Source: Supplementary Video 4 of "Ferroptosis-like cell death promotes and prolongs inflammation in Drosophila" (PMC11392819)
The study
The authors injure living Drosophila embryos, by laser, needle or UV irradiation of single cells, and film the damaged epithelium and the macrophages beneath it with injected dyes.

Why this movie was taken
It is part of characterising what happens to a single epithelial cell of the ventral epithelium after targeted UV (405 nm) irradiation. The epithelium (mcherry-moesin) and the macrophages (mcherry) are both red. Two dyes were co-injected: SYTOX (green), a dye that cannot cross an intact membrane, and far-red annexin V (white), a label for dying cells. Four panels, left to right: red, green, white, merge. Spinning-disc confocal maximum projections; embryos normally at stage 15. The printed clock (min:s) runs from −00:45, before UV, to 30:00; 62 frames, so about 30 s apart (inferred). Scale bar 10 µm. The target cell is not marked in the first frame.

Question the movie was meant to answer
Does the irradiated cell take up or bind either dye, when and where, and what do the cell and the surrounding red-labelled cells do over the half hour?

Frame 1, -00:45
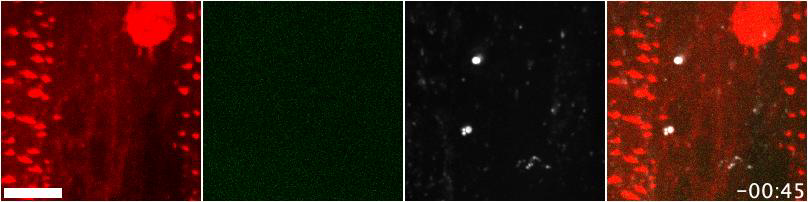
The ventral epidermis is a single sheet of tightly joined cells, and macrophages (hemocytes) patrol the hemolymph-filled space beneath it, engulfing dying cells and debris. Moesin's actin-binding domain makes the mCherry reporter mark epithelial F-actin. The rows of bright, tapered spots flanking the field are therefore most likely actin bundles of forming denticles, expected at stage 15, with a smooth stretch of epidermis between them where cell outlines are faint. The large, intensely labelled body, roughly 9 µm across with short projections, is probably a macrophage, rounded and only modestly protrusive.

The dyes probe two separable membrane properties. Annexin V binds phosphatidylserine, which living cells keep on the inner leaflet; SYTOX fluoresces on nucleic acid once the membrane is breached. In classical apoptosis exposure precedes leakage, whereas in lytic death the membrane opens and both dyes can enter. UV on one cell will test which sequence follows.

For now the tissue is intact: no cell or nucleus takes up SYTOX. A few annexin-positive bodies, 1–2 µm or smaller and some clustered, already lie in the smooth region. They are probably remnants of earlier developmental apoptosis, not the target's response. One small particle overlies the macrophage, but a projection cannot show whether it has been engulfed. Together they set the baseline for any new labelling.

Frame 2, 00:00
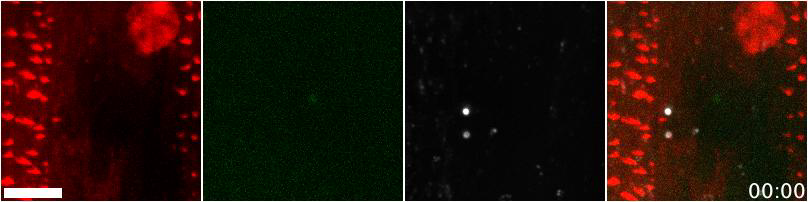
The UV pulse has hit the smooth epidermis, but the target cell shows no clear membrane failure yet. Moesin reporter signal has dropped by roughly 80% across a patch wider than one cell, and more mildly, by about 40%, in smooth epidermis and denticle belt well outside it; the macrophage has dimmed too. Loss on this scale, ignoring cell borders, is more likely mCherry bleached by scattered 405 nm light, perhaps with a focus change, than dismantled actin, so it doesn't show that these cells are damaged.

Within the dimmed patch lies one very faint SYTOX-channel spot, about 1 µm across. It could be the first dye reaching nucleic acid through a leak, or UV-induced autofluorescence; it is smaller than a nucleus, and only sustained brightening would establish entry. No annexin V marks this site.

The macrophage stays in place, and its dimmer body now reveals darker pockets, probably vacuoles. The annexin-positive bodies are rearranged by several micrometres, so at least some are probably loose in fluid rather than fixed in the epidermis.

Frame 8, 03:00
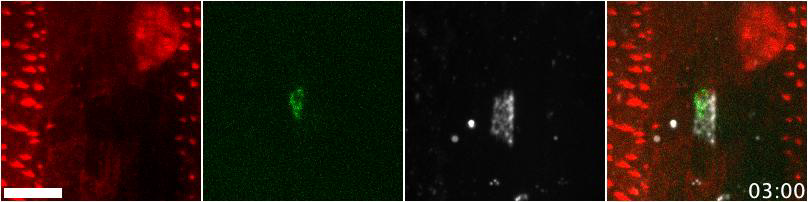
The irradiated cell is losing its membrane barrier: within three minutes both dyes label the same site in the smooth epidermis. SYTOX leads slightly. At 00:30 the earlier point gives way to a faint haze, which by 01:00 resolves into two weak patches about 3 µm apart, while annexin V is still at background. One patch sharpens by 02:30 into a roughly 3 × 6 µm body, probably the nucleus. Annexin V faintly fills a straight-sided, roughly 4 × 10 µm cell around it by 01:30, then brightens steeply and turns granular, strongest along one border.

Such a short lag, with SYTOX no later, favours early membrane failure over slow apoptotic exposure. Annexin V could then be binding inner-leaflet and organelle phosphatidylserine, though necrotic cells can also expose it actively before rupture [PMC10113483], and projection can't separate the two. The cell keeps its footprint without obvious blebbing.

The second SYTOX patch stays faint, at the cell's strong border and partly beyond its annexin-filled outline. It could be a slight leak into a neighbour, nucleic acid escaping the target, or UV-induced autofluorescence, so complete sealing of the neighbours can't be assumed.

The macrophage's near edge tapers, but the epidermis, denticles included, drifts about 1.5 µm the same way, so the gap to the target closes by only about 0.5 µm. That isn't evidence of attraction.

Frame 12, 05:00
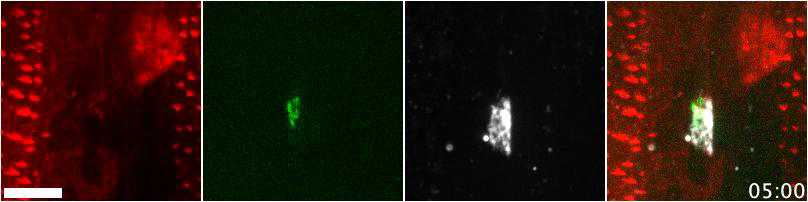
The irradiated cell keeps gaining annexin V, which more than doubles between 03:00 and 05:00, while its SYTOX signal rises only about another 40% and slows, as expected if its membrane is already open. SYTOX is small and nuclear binding sites may already be filling, whereas annexin V, a protein of about 36 kDa, enters more slowly and has many membranes to bind. Its signal climbs steadily, becoming brightest along the same border, and elsewhere forms a mesh around dark gaps. That mesh favours labelling of internal membranes such as ER or mitochondria around unlabelled vacuoles, though patchy surface binding remains possible. The clumpy SYTOX-labelled nucleus keeps its size, so condensation is not evident yet.

The corpse holds its length and shape without obvious blebs. The faint SYTOX patch beside its strong border persists without brightening; otherwise surrounding cells stay free of dye. No moesin-rich ring is visible around it, although bleaching limits that test. In earlier work an actin ring in the neighbours extruded such cells about when annexin V appeared [PMC7262594]. A drifting annexin-positive body reaches the corpse's edge by 04:30 and remains there, perhaps stuck.

The macrophage's tapered tip moves only with the common tissue drift, so it gains nothing on the corpse and remains several micrometres short of it.

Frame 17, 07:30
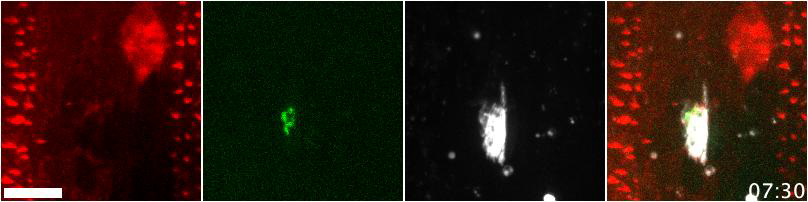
The irradiated cell's corpse goes on accumulating annexin V while its SYTOX signal stays roughly level. Dark gaps in the annexin mesh fill until much of the body looks uniformly bright, though display saturation may hide remaining structure. The cell keeps its length of about 10 µm, and the clumpy nucleus persists at one end, with little further condensation.

By 07:30 a thin annexin-positive strand, about 4 µm long, extends from the corner of the strongly labelled border, where a small nub was present at 07:00. It may be a membrane tether drawn out by fluid or tissue movement, or debris caught there; one frame cannot decide.

More annexin-positive particles appear around the corpse, and one has a brief SYTOX-positive neighbour at 07:00. They could be shed fragments or circulating debris. The body I called perhaps stuck did not stay at that edge.

The macrophage becomes more compact and draws in its tapered tip while the epidermis carries the corpse on, so the gap between them widens by about 2 µm. Its pointed end was therefore not a sign of sustained attraction.

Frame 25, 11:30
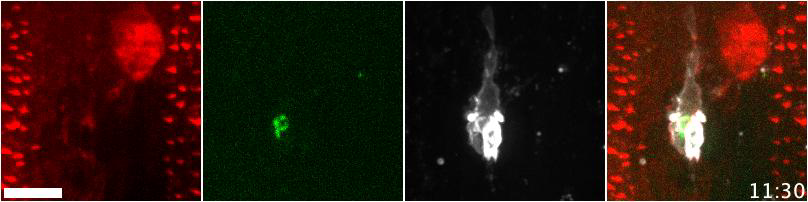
The corpse is no longer holding its shape: its membranes are now bulging and spreading beyond the cell. The annexin-positive strand curls by 08:00, supporting attached, flexible membrane rather than passing debris, and is gone by 09:00. By then a faint annexin-positive sac extends well over 10 µm from the nuclear end. It sharpens into outlined, tapering compartments with a narrow waist. It may be a thin membrane balloon pushed out by swelling, but newly labelled neighbouring cells or membrane wicked along their borders would look similar. No new SYTOX-positive nucleus appears in it, so nothing shows that neighbours have ruptured.

A bright lobe juts sideways at 09:30, turns ragged, then rounds up, while the main body shortens and dark vacuole-like gaps reappear. The nucleus stays clumped around a dark centre without fragmenting, favouring lytic breakdown over classical apoptosis.

A faint reporter-positive streak lies between macrophage and corpse, perhaps a thin process, but contact isn't evident. Small particles carrying both dyes linger near the macrophage's edge, not clearly engulfed.

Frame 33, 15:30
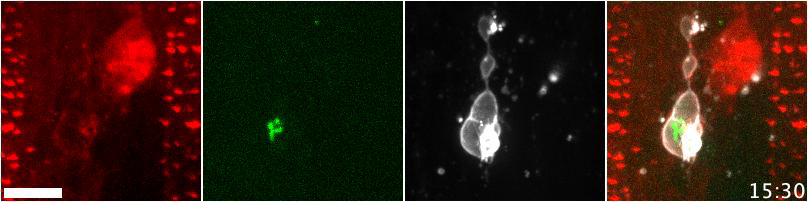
The corpse's membranes are ballooning into thin-walled sacs while its dense remnant sheds pieces. The faint extension resolves into three compartments joined by narrow necks, about 18 µm in all. A smooth sac beside the nucleus also fills out by about 13:00, and annexin V brightens along the rims. Hollow compartments with no new SYTOX-positive nuclei now favour membrane balloons over ruptured neighbours, though projection and faint reporter signal at a neck keep tissue membrane possible. Swelling of membrane freed from its cortex could inflate the sacs, and membrane tension would bead a narrow tube this way, but neither force is measured here. UV-killed cells in this epidermis are known to be extruded [PMC7262594], so part of the change may be the corpse leaving the sheet.

The bright lobes around the corpse come away by about 13:00, and strongly annexin-positive bodies drift along the chain; some are probably those shed pieces. SYTOX remains in one clumpy nucleus, which has shortened from over 5 to under 4 µm since 05:00 without stepwise fragmentation.

The macrophage now starts to approach: from about 12:30 its near edge gains roughly 2.5 µm on the corpse while the denticles barely drift. Annexin-positive particles overlie it from 13:00, but shift or reappear at its edge, so engulfment isn't shown. The faint streak toward the corpse fades by about 13:00, weakening the idea of a lasting process.

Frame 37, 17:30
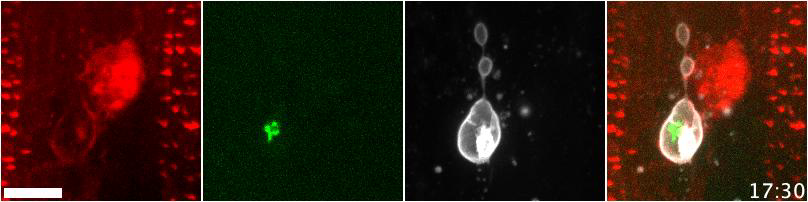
The macrophage keeps moving onto the corpse's membrane sacs, now faster, and engulfment may be starting. Its near edge advances about 3 µm, mostly by 16:30, while the denticle rows hold position. The edge then broadens into a thin, vacuole-filled lamella, and a narrow tail on the opposite side shortens, as in directed migration. The loops at that edge could be macropinosomes or small phagocytic cups.

A reporter-positive outline around the corpse, faint at 15:30, becomes clearer by 17:30 and appears to join the macrophage's lower edge. The flank nearest the macrophage is probably a thin phagocytic sheet. On the far side the outline only keeps pace with annexin V, in the same proportion as before the approach, so bleed-through or epithelial cortex could explain it. Projection can't prove enclosure, but lasting contact is now plausible.

Inside, the lobed sacs round into one smooth, egg-shaped outline with faint internal partitions. The small beads shrink slightly and their lower neck lengthens, consistent with a tense membrane tube. SYTOX remains in the same single clumpy nucleus, so no surrounding cell has become strongly leaky.

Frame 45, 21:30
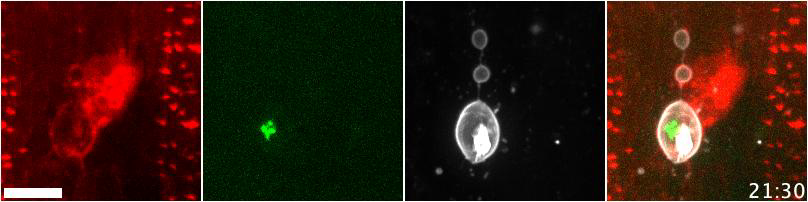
The macrophage now appears to be wrapping the corpse and one of its attached membrane sacs, though neither is visibly detached or carried off. Its body lengthens and its near edge closes a further 3–4 µm on the corpse's nucleus; by 21:00 a bright foot meets a granular reporter-positive ring. On the corpse's far side, reporter rises out of proportion to annexin V between about 19:30 and 20:30, then weakens, suggesting a thin sheet that reached round but wasn't maintained evenly. A second, small ring forms around the lower bead between 19:00 and 21:00. The upper bead has similar annexin V brightness but no ring, which argues against bleed-through there and favours a phagocytic cup.

The corpse's envelope rounds up sharply at 21:00, then lengthens again by 21:30, probably yielding to squeezing or pulling. The lower bead moves about 1 µm closer to it as the neck shortens.

The clumpy SYTOX-labelled nucleus and annexin V-bright remnant persist, so digestion is not evident. From about 18:00 a separate, very faint SYTOX-channel spot, about 2 µm across, appears some 15 µm from the corpse. It carries no annexin V, and whether it is a nucleus is unclear. A projection cannot show whether the cups have closed.

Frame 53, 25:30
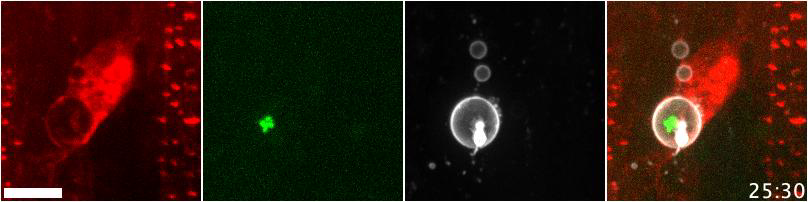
The macrophage is spreading further around the corpse, whose outer membrane relaxes into a near-sphere. Its foot advances about 3 µm along the corpse's flank, mostly after 23:30, and the reporter ring becomes smoother, strengthening most on that flank and lower side, as expected of an extending phagocytic cup; its far side stays weak. The ring on the lower bead persists. From 23:30 a reporter-positive strand, about 5 µm long by 25:00, also extends from the corpse's far pole. It may be a protrusion of this macrophage or of another cell.

The envelope shortens by 1–2 µm and widens by less than 1 µm, keeping about the same projected area, so it is rounding without clear further swelling. Its pointed poles and internal folds disappear as the necks between corpse and beads thin almost to invisibility; fine annexin-positive dots still bridge the lower one. Thinner tethers probably pull less, perhaps helped by the spreading cup. The upper bead also rounds up and moves about 2 µm closer to the lower one, suggesting that the tether between them shortened.

Inside, the annexin V-bright remnant narrows into two lobes, and its tail projects past the envelope, which argues against a simple sealed sac. The lobed SYTOX-labelled nucleus compacts a little more but persists, so digestion still isn't evident.

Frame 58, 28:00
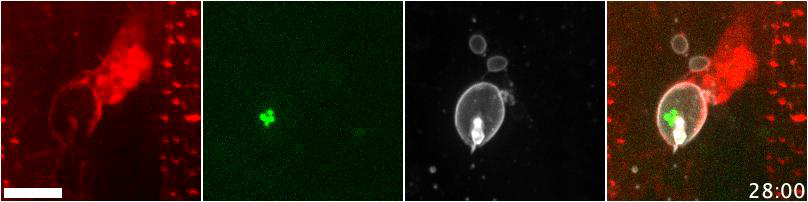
The macrophage is pulling back without the corpse, so the phagocytic cup appears to be failing. The surrounding reporter ring distorts by 26:30; by 27:30 it has become two thin arms, one with a free lower end, and that arm shortens by 28:00. Meanwhile the cell body withdraws 3–4 µm without obviously shrinking, while the denticles largely hold position. Rear contraction with lingering adhesions could produce this, as could a cup unable to close around so large a target. Macrophages can make cups this large around UV-killed cells [PMC7262594], so size alone need not be the limit.

The corpse's envelope buckles at 26:30 as its projected area jumps by 15–20%, then stretches toward the macrophage, suggesting that the cup had been holding it compact and that remaining attachments now pull on it. The lower bead loses its clear ring, yet deforms and shifts about 3 µm with the macrophage's edge. A fine annexin-positive strand links bead to corpse more clearly, consistent with a tether under tension.

The SYTOX-labelled nucleus stays in the corpse. Annexin V along the envelope drops within about a minute as the envelope spreads, while the free upper bead keeps its brightness. Redistribution of label or a change in the membrane's orientation fits that step better than bleaching or refocusing; neither shows digestion.

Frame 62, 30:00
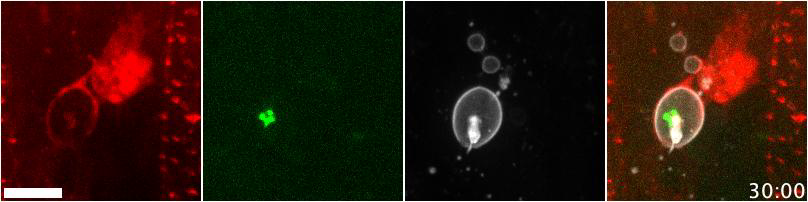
The macrophage keeps hold of the corpse but still hasn't internalised it. Its compact body stays back, while the sheet around the corpse narrows at its base to a thin stalk by 30:00. The reporter outline smooths again over the near flank and faintly round the far side, but it stays open at the pole where the annexin-bright tail emerges. The cup has therefore stalled rather than closed, though a projection cannot show its full extent.

The lower bead rounds by 29:00 and settles about 1 µm from its stretched position, suggesting pull on it has eased. Annexin-positive membrane at the corpse's shoulder draws into a short stalk by 29:00, then gathers into a clump at the macrophage's margin, with only a small piece between them by 30:00. The macrophage may be nibbling off membrane, though passive tether breakage would look similar.

The corpse's envelope shrinks slightly, by under 10% in projected area, and its lobed SYTOX-labelled nucleus persists. The separate faint SYTOX spot has slowly brightened, but it hasn't followed the epidermis's drift, so it is probably not an epidermal nucleus. Over half an hour, early dual labelling and ballooning favour lytic death. No neighbour becomes strongly SYTOX-positive, and clearance is incomplete.

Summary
The ventral epidermis is a sealed epithelial sheet, and the macrophages beneath it clear dying cells. Before UV, no nucleus takes up SYTOX. By 01:00 faint SYTOX haze marks the irradiated site, slightly ahead of annexin V, and by 03:00 both dyes label one cell: SYTOX marks a probable nucleus at one end, and annexin V fills the straight-sided cell body, brightening until the display saturates near 07:30. This near-simultaneous labelling suggests early membrane failure, with annexin V probably reaching internal phosphatidylserine.

From about 09:00 the corpse's membranes appear to balloon into thin-walled sacs, which by 15:30 form a chain joined by narrow necks. The main sacs then round into one smooth envelope holding an annexin V-bright remnant and a single nucleus, which gradually compacts and rounds up without fragmenting.

A nearby macrophage makes no net approach at first, loses about 3 µm on the drifting tissue by 11:30, then advances from about 12:30. By 21:30 reporter-positive sheets partly surround the corpse and one bead. The cup opens and its body withdraws 3–4 µm by 28:00, but a narrow stalk still links it to the corpse at 30:00. Clearance is incomplete.

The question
Partly answered. The irradiated cell clearly acquires both dyes within three minutes: weak SYTOX by 01:00, faint annexin V by 01:30 and a distinct SYTOX-labelled nucleus by 02:30. Strong SYTOX stays in that nucleus. Annexin V first fills the cell (05:00), then outlines sacs (15:30) and the rounded envelope with its dense remnant (21:30, 30:00). This favours lytic death over classical apoptosis, but 30 s sampling and projection cannot firmly separate surface from internal annexin binding. No neighbour becomes strongly SYTOX-positive, but a faint patch beside the target from about 01:00 leaves a slight leak, or UV-induced autofluorescence, open; bleaching obscures the neighbours' actin response. The macrophage approaches and appears to wrap the corpse (12:30–30:00), but closure, internalisation and digestion are not shown. On the far side the reporter outline mostly follows annexin V, so only the near flank and the bead ring are secure signs of wrapping. One cell, without an unirradiated control, cannot establish how typical this is; two companion recordings of other UV-irradiated cells show similar annexin-rimmed swelling.

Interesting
First, the corpse's extension becomes a string of beads (11:30–15:30). Tension in membrane freed from its cortex could cause this pearling. I am fairly confident of the shape, less so of the source or mechanism. UV-killed cells in this epidermis are also extruded [PMC7262594], which projection hides here. A membrane-tethered reporter in only the target cell, with z-stacks and osmotic or actin perturbation, would test these.

Second, the ruptured cell later has a smooth envelope. It abruptly widens by 15–20% in projected area at 26:30, just as the macrophage's cup opens, then rounds again. Some membrane may have resealed and hold pressure, or the cup may have been holding it compact; both are speculative. A differently coloured impermeant dye injected late, beside a small dextran, would show whether the envelope and nucleus remain accessible.

Third, the macrophage makes sustained contact only after about 15 minutes, although in other embryos macrophages arrive within minutes of UV and wrap corpses in cups about as large as themselves [PMC7262594]. A ring forms on the lower bead but not the similarly labelled upper one, so proximity may matter more than phosphatidylserine alone. I am moderately sure of the pattern. A companion recording with only macrophages labelled shows similar rings around a swollen corpse and a bead, supporting true cups. Such a reporter beside both dyes, with loss of the engulfment receptor Draper, would test what limits closure.

